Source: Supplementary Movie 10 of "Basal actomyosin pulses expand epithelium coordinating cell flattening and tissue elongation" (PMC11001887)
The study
The authors film follicle cells, the epithelial layer around the growing oocyte, in dissected, slightly compressed egg chambers from about stage 10B to 12. They ask how actin and myosin at the basal side of these cells relate to changes in cell and tissue shape.

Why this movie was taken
It shows the basal networks at high resolution during the stage the authors call the spreading phase; a companion movie shows an earlier, pre-wave stage. No inhibitory or RNAi treatment is mentioned. Imaging is random illumination microscopy (RIM), a super-resolution method. Left panel: LifeAct-GFP (F-actin). Middle: Sqh-RFP, the myosin-II regulatory light chain, labelled MyoII. Right: merge, LifeAct green and MyoII red. Arrows in the first frame give the axes: anterior left, posterior right, dorsal up, ventral down. The clock is in seconds, from 0 to about 180 s over 31 frames (about 6 s apart). Scale bar 2 µm.

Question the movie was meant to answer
How are basal F-actin and myosin-II arranged at this stage, how does each signal move over time, and how do the two relate in space and time?

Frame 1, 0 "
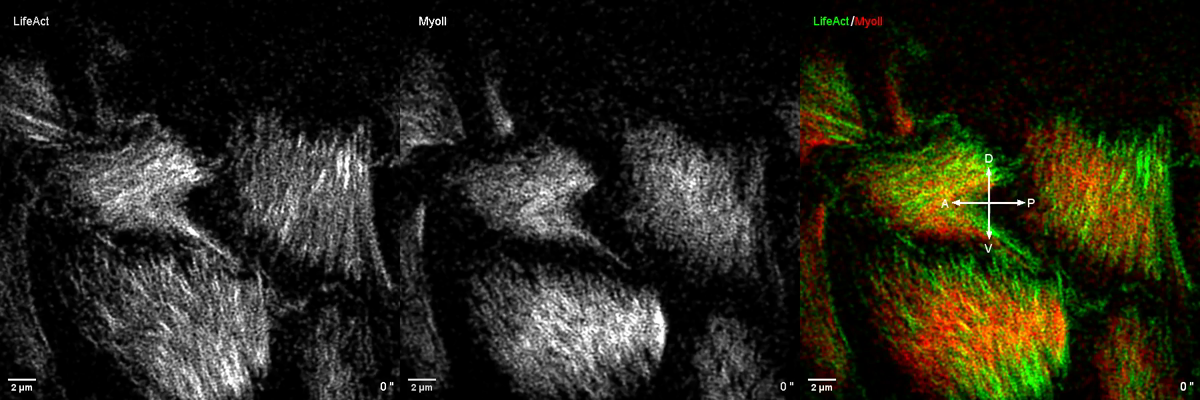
Each follicle cell sits with its basal face on the basement membrane around the egg chamber, and here each basal face carries its own sheet of actin bundles loaded with myosin-II. In earlier oogenesis such bundles are known to be stress fibres anchored through integrins, running mostly around the chamber's circumference. Myosin pulls on them in pulses, helping the tissue act as a contractile corset. Later the follicle cells flatten and spread as the oocyte enlarges, so the question is how the network moves while cells gain area.

At this moment the networks are dense but not uniformly aligned. The posterior cell holds near-parallel bundles along the dorsal-ventral axis and the ventral cell holds oblique ones, while the cell between them has bundles tilted toward the anterior-posterior axis and a tapered, actin-rich extension pointing posterior-ventrally. Sqh is finer-grained and concentrates over the interior of the sheets, whereas LifeAct continues alone into a fringe of filament ends, clearest along the dorsal margin of the ventral cell. That fringe probably marks adhesive or protrusive ends with little motor. Myosin also piles up at this cell's posterior edge. The signal-poor gaps may be network-free cell margins or membrane outside the focal plane; a single frame cannot show whether anything is contracting.

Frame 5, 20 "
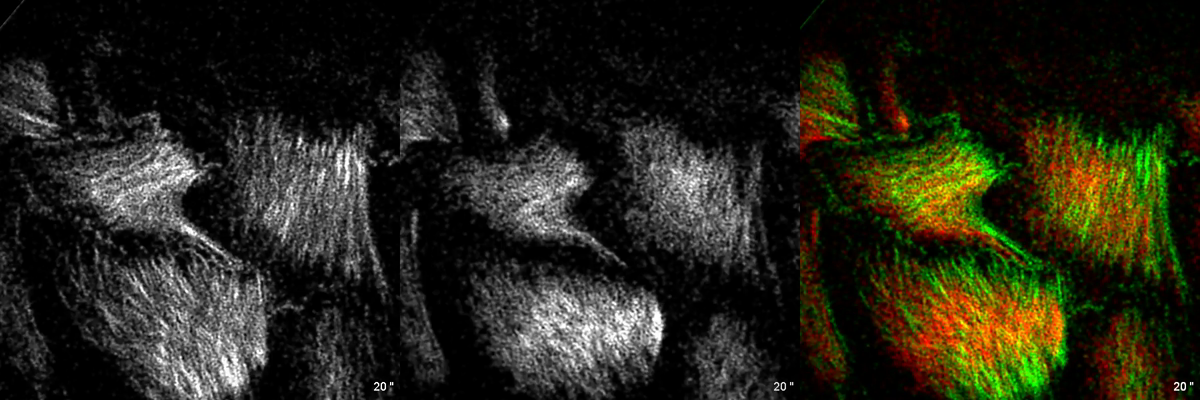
Myosin is loading onto the middle cell's posterior-ventral extension while the basal sheets stay in place. Sqh along the extension rises by about a third in these 20 seconds, from faint, broken patches, whereas LifeAct in the same stretch is almost unchanged. Motors are therefore probably joining an existing actin bundle. Sqh runs mainly on the ventral side of the LifeAct, with finer LifeAct filaments splayed ventral to it, and continues into a myosin-rich band along the cell's ventral margin. The concave edge between extension and cell body suggests a bundle under tension between adhesions, though no recoil tests this.

The interior bundles hold their position and orientation, which fits sheets anchored to the basement membrane, and cell edges shift by less than about 0.2 µm. The middle cell's dorsal and posterior fringe of fine, looped LifeAct filaments changes outline from frame to frame while the bundles behind it persist, which fits small actin-driven ruffles or short protrusions with little detectable Sqh. Myosin remains at the ventral cell's posterior edge, so this enrichment outlasts a brief pulse on this timescale.

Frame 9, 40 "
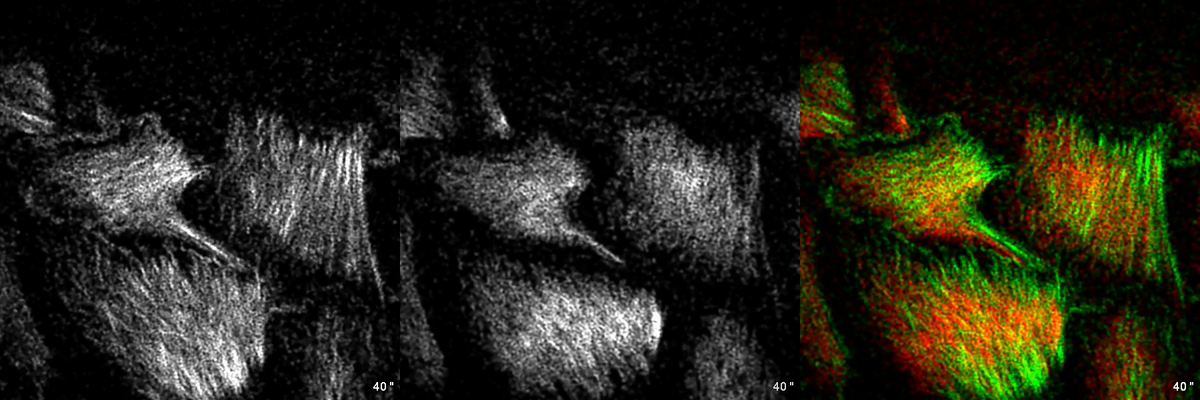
The middle cell's posterior-ventral extension is consolidating into a compact actomyosin cable, and it starts to lengthen. Sqh, patchy at 20 seconds, becomes a more continuous strand by about 30 seconds and gains roughly another quarter by 40, while LifeAct in the same stretch stays level. Myosin is therefore probably recruited to, or retained on, filaments already bundled; a focus change alone should have altered both signals. The end of the Sqh strand stays put, but the concave edge at the cable's base moves anteriorly by about 0.35 µm, so the body is pulling away from a tip that is probably anchored. Motor loading here does not shorten the cable. LifeAct still lies mainly on the concave side and Sqh ventrally, although a small channel offset could exaggerate that separation.

At the same cell's dorsal-posterior corner, LifeAct-rich filaments fork, merge into a spike and fork again with no lasting advance, supporting local actin turnover with little motor. Faint Sqh is beginning to fill this cell's anterior margin. Sqh persists at the ventral cell's posterior edge, and no sheet contracts as a whole.

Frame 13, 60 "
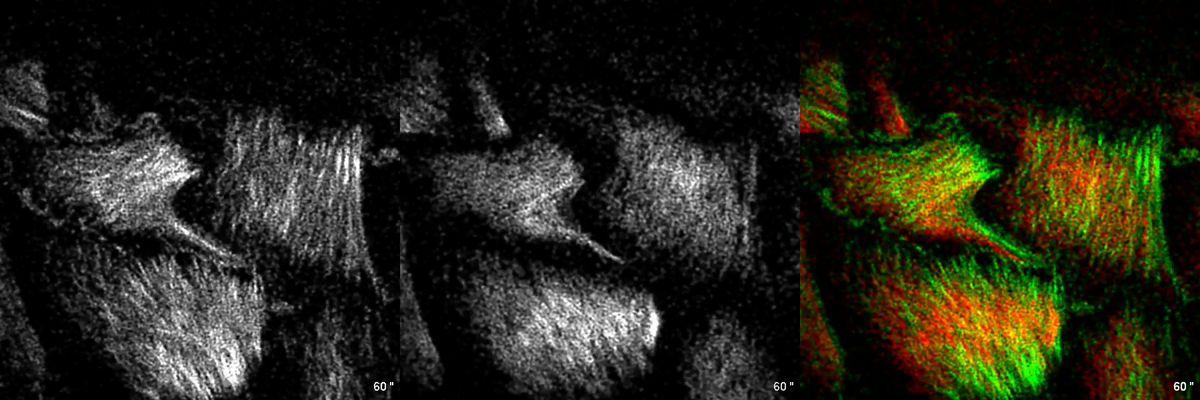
The middle cell's cable has finished gaining myosin but keeps being drawn out. Sqh along it levels off, so motor recruitment and loss are probably balanced, while its tip stays fixed and the concave edge moves another 0.3 µm anteriorly. The cable thus behaves more like a tether left at an anchored point than a shortening one, although the force in it is unknown.

Myosin meanwhile enters the anterior margins of the middle and posterior cells, where Sqh was nearly absent at the start. The bundles inside both sheets stay where they were, so this is not the whole field sliding. New network is probably assembling at the anterior edge, though a slow change in which part of the basal surface is in focus could look similar. Fine, looped LifeAct filaments along the middle cell's anterior-ventral margin, beyond the Sqh-rich sheet, probably mark small ruffles there.

At the dorsal-posterior corner, the forked LifeAct projection shortens by about 45 seconds, re-forms as a spike, then ends as a blunt tuft set slightly farther anterior. The ventral cell's posterior Sqh band persists.

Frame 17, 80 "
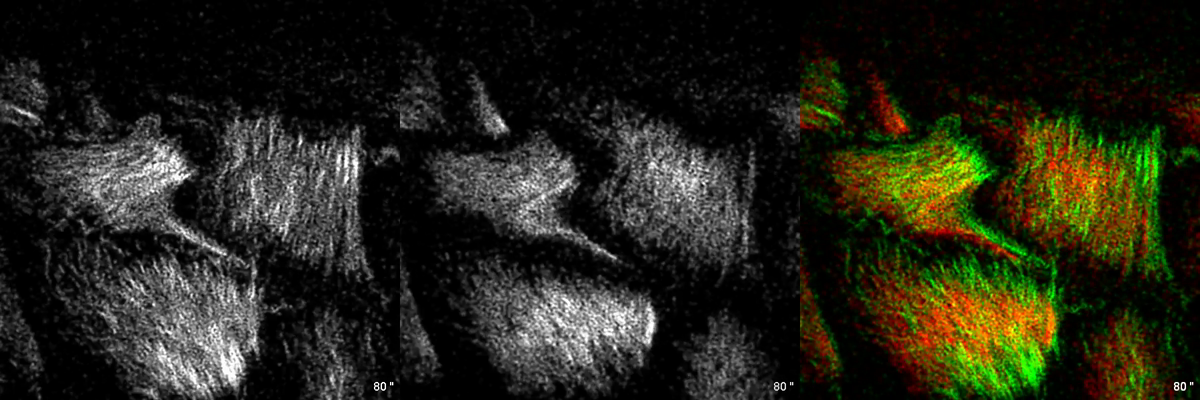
The middle and posterior cells are shifting their basal networks anteriorly at the margins while the sheet interiors stay fixed. Sqh keeps filling both cells' anterior margins, and the Sqh-bearing area grows about 3% and 5% respectively in 20 seconds. The middle cell's posterior edge steps back a further 0.3 µm, carrying the dorsal-posterior LifeAct tuft with it as the tuft sharpens by 75 seconds and is blunt again at 80. Interior bundles and the cell posterior to the ventral cell do not move with these edges, so stage drift does not explain the shift. In migrating follicle cells at stage 7, stress fibres similarly add segments at the front over stationary adhesions (PMC8610420); whether that happens here is a guess.

In the middle cell's cable, LifeAct continues past the Sqh strand as faint, fine filaments that almost reach the upright LifeAct filament at the ventral cell's posterior-dorsal corner by 75 seconds. The tip is probably an adhesive or polymerising end with little motor. Looped LifeAct filaments keep rearranging along the anterior-ventral margin without comparable Sqh. The ventral cell's posterior edge retracts about 0.3 µm, and its Sqh band begins to dim slightly.

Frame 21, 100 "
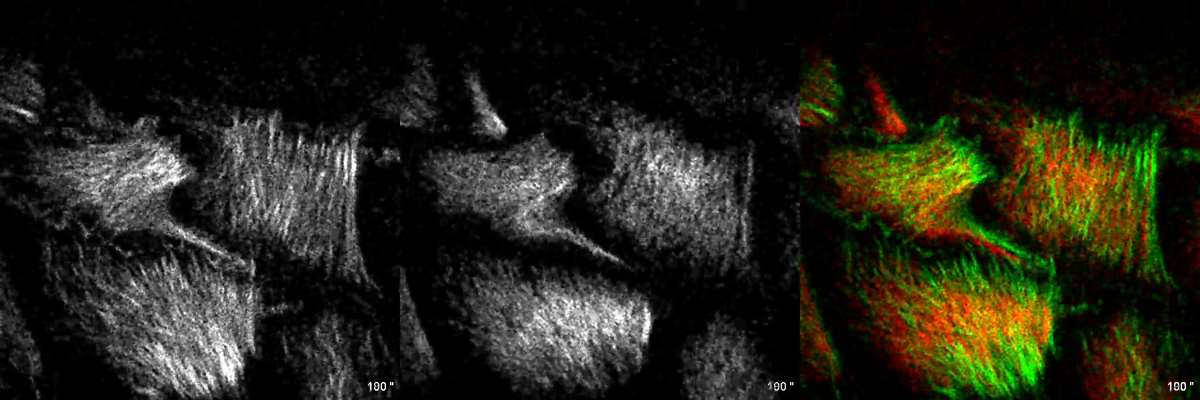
The ventral cell is drawing its posterior edge toward the anchored tip of the middle cell's cable, and actin is closing the gap from the other side. The ventral cell's posterior edge, with the fine upright LifeAct filament at its dorsal corner, moves anteriorly by about 0.35 µm, while the bundles inside the sheet stay put. Beyond the Sqh strand, the cable's LifeAct tip is loose and interrupted from 80 to 95 seconds, then spans the gap to the upright filament at 100 seconds. Sqh ends in nearly the same place throughout. This link had almost formed at 75 seconds and weakened, so it is better read as a flickering contact of motor-poor filaments than as steady extension. Images become smoother from about 85 seconds, which can make fine filaments look more continuous. Contact does not show that the two cells are mechanically coupled.

The posterior cell's posterior margin keeps a thin Sqh strand between LifeAct-rich bundles, so neighbouring bundles may carry different motor loads, although a channel offset may explain some of the separation. The ventral cell's posterior Sqh band persists but keeps dimming.

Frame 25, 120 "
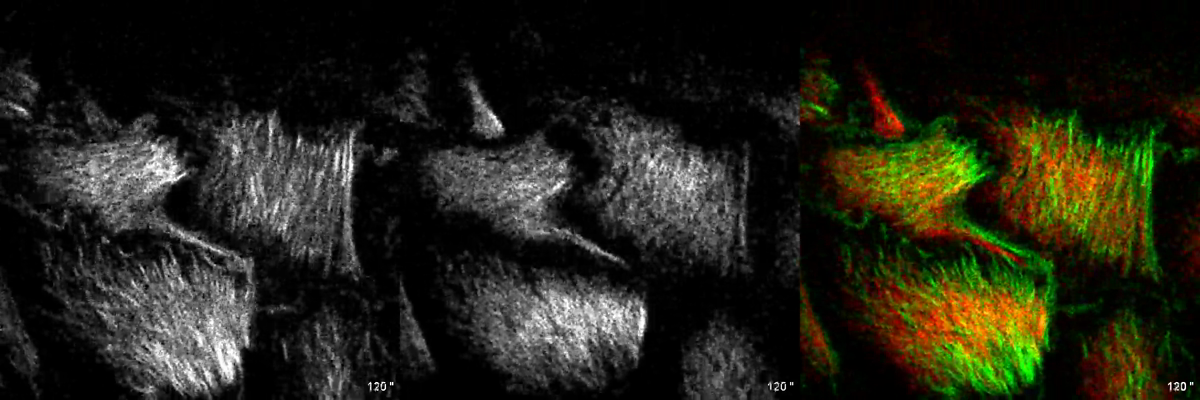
The cells' posterior edges are now retracting anteriorly at their fastest so far, while their tissue stays anchored beneath. The ventral cell's posterior edge moves about 0.35 µm in 20 seconds, close to 1 µm per minute over the last minute against about 0.4 in the first, and the middle cell's concave edge moves by a similar amount. The filaments lining these edges travel with them, but interior bundles, the cable's tip and the cell posterior to the ventral cell stay almost still. This is therefore local edge movement rather than drift, probably rear retraction, although contraction and relaxation of adhesion cannot be told apart here.

The middle cell's cable grows longer and lies nearer the anterior-posterior axis as its base recedes. LifeAct still runs past the Sqh strand to the upright filament at the ventral cell's corner and appears to bend there, but image smoothing at that spot limits how far its continuity can be trusted, and its owner is unclear. Sqh on the middle cell's ventral margin is slightly weaker than earlier, perhaps from motor loss or bleaching. The ventral cell's posterior Sqh band is narrower and dimmer but still distinct.

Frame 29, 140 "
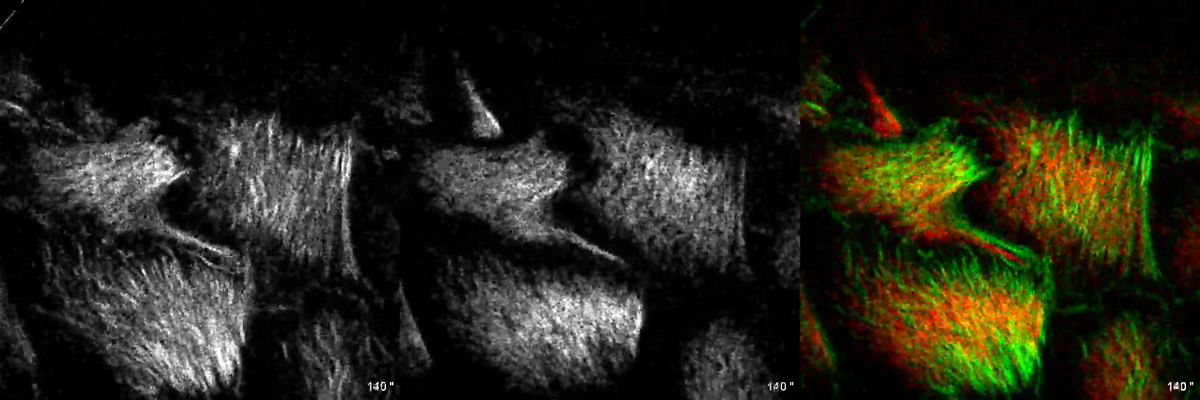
The middle cell's cable is losing its motor-poor actin contact with the ventral cell's corner, while its myosin-bearing part stays intact and goes on lengthening. LifeAct still reaches the upright filament through about 135 seconds, but by 140 the last stretch is faint and broken. The contact was therefore probably a transient, loosely bundled structure rather than a lasting extension, although a focus change could also thin it. The cable's tip does not recoil, and the concave edge continues anteriorly by about 0.3 µm without a jump, so losing the link makes no visible mechanical difference.

On the cable's ventral side a fine LifeAct strand stands out more clearly, so Sqh lies between two actin strands. Fine LifeAct was splayed on this side in the first half-minute too, so this is probably a persistent flank that has become more compact and distinct. A simple channel offset cannot put actin on both sides, which favours some real separation of filaments and motors, though the ventral strand could belong to the neighbouring cell.

The dorsal-posterior spike persists on an edge that is still receding. The ventral cell's posterior edge also moves back about 0.3 µm, and its Sqh band fades further.

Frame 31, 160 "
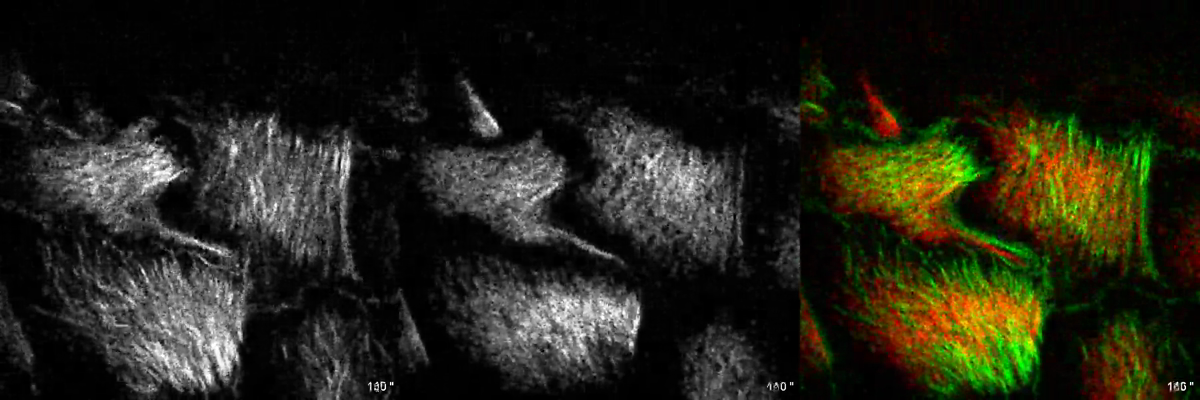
The cells continue the same slow margin exchange in this last interval, which is short: the final stamp is blurred, and the 5-second cadence puts it at about 150 seconds. The middle cell's cable keeps its anchored tip and its Sqh strand, slightly dimmer than at its peak and still flanked by LifeAct on both sides, while the concave edge moves on by about 0.2 µm. The actin contact with the ventral cell's corner stays faint and is not rebuilt.

Over the whole movie the middle and ventral cells' posterior edges have retracted anteriorly by about 1.6 to 2 µm, and Sqh has filled the anterior margins of the middle and posterior cells. The Sqh-bearing areas of these two sheets have grown by about 16% and 20%, while that of the ventral cell has fallen by about 15% and its posterior Sqh band by about a third. Interior bundles barely moved. LifeAct-bearing areas changed by only a few percent, so this is redistribution of myosin and of sheet edges rather than proof of cell spreading. A gradual focus tilt could contribute, but it would not easily carry the edge filaments along. Tension was never measured.

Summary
Each follicle cell carries a basal sheet of actin bundles bearing myosin-II, with bundle direction differing between neighbours. From 0 s to the last frame (about 150 s by the 5-second cadence), bundles inside the sheets stayed nearly fixed, as expected if anchored to the basement membrane, while the margins moved. The posterior edges of the middle and ventral cells retracted anteriorly by about 1.6 to 2 µm, the ventral cell's faster after 60 s. Sqh filled the anterior margins of the middle and posterior cells. Because interior bundles, the cable's tip and the cell posterior to the ventral cell barely moved, this is not stage drift.

In the middle cell's tapered extension, Sqh rose by about two thirds in 40 s with little change in LifeAct, then held. The extension lengthened because its tip stayed fixed as the cell body receded. Motor-poor actin flickered past its tip to the ventral cell's corner, most continuously from 100 to 135 s, and broke by 140 s without recoil.

Sqh-bearing area grew about 16% in the middle cell and 20% in the posterior cell, but fell about 15% in the ventral cell, whose posterior Sqh band dimmed by about a third. LifeAct-bearing areas changed by only a few percent, so cell spreading is not shown. A slow focus tilt could contribute.

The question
The movie answers this partly. Arrangement is clear: both signals occupy the basal sheets, with Sqh finer-grained and strongest in the interiors, and LifeAct forming resolved bundles that extend into motor-poor fringes. Sqh-rich edges are exceptions.

Over time, LifeAct remodels at fringes with little Sqh, while new Sqh enters anterior margins along with a smaller LifeAct gain. Inside the sheets the two signals do not follow one common pattern: in the ventral cell's interior LifeAct rises by about a third while Sqh falls slightly, in the middle cell Sqh rises by about a fifth while LifeAct rises less, and in the posterior cell both are nearly flat. Opposite trends argue against bleaching alone. No full pulse is seen, but basal oscillations at stages 9 to 10 were modelled with a period of 6 to 8 min (PMC4759631), so this movie could cover less than half a cycle. Period and time lag stay unresolved, a channel offset may exaggerate the separation, and force was not measured.

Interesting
1. A tapered Sqh-rich structure dorsal to the middle cell has little LifeAct and becomes brighter and larger, nearly doubling in area by about 105 s before shrinking slightly. It could be a cell corner loading myosin, or a cell expressing little LifeAct. The mismatch is clear, its meaning is not. Phalloidin staining and a membrane marker would separate these.

2. The middle cell's cable lengthens from a fixed tip: the concave edge moves about 2 µm away while Sqh in the cable rises, then holds. This resembles a tether or retraction fibre left at an adhesion, with moderate confidence. A labelled integrin or talin would test anchorage, and laser cutting would test tension.

3. Margins move over stationary bundles. In migrating follicle cells at stage 7, stress fibres add segments at the front over stationary adhesions, and an adhesion at the fibre's end slides with the rear (PMC8610420). A related exchange is possible here, but the stage and fibre direction differ. Photobleached marks on LifeAct and Sqh, with a membrane marker and a focal stack, would separate assembly from a focus tilt.

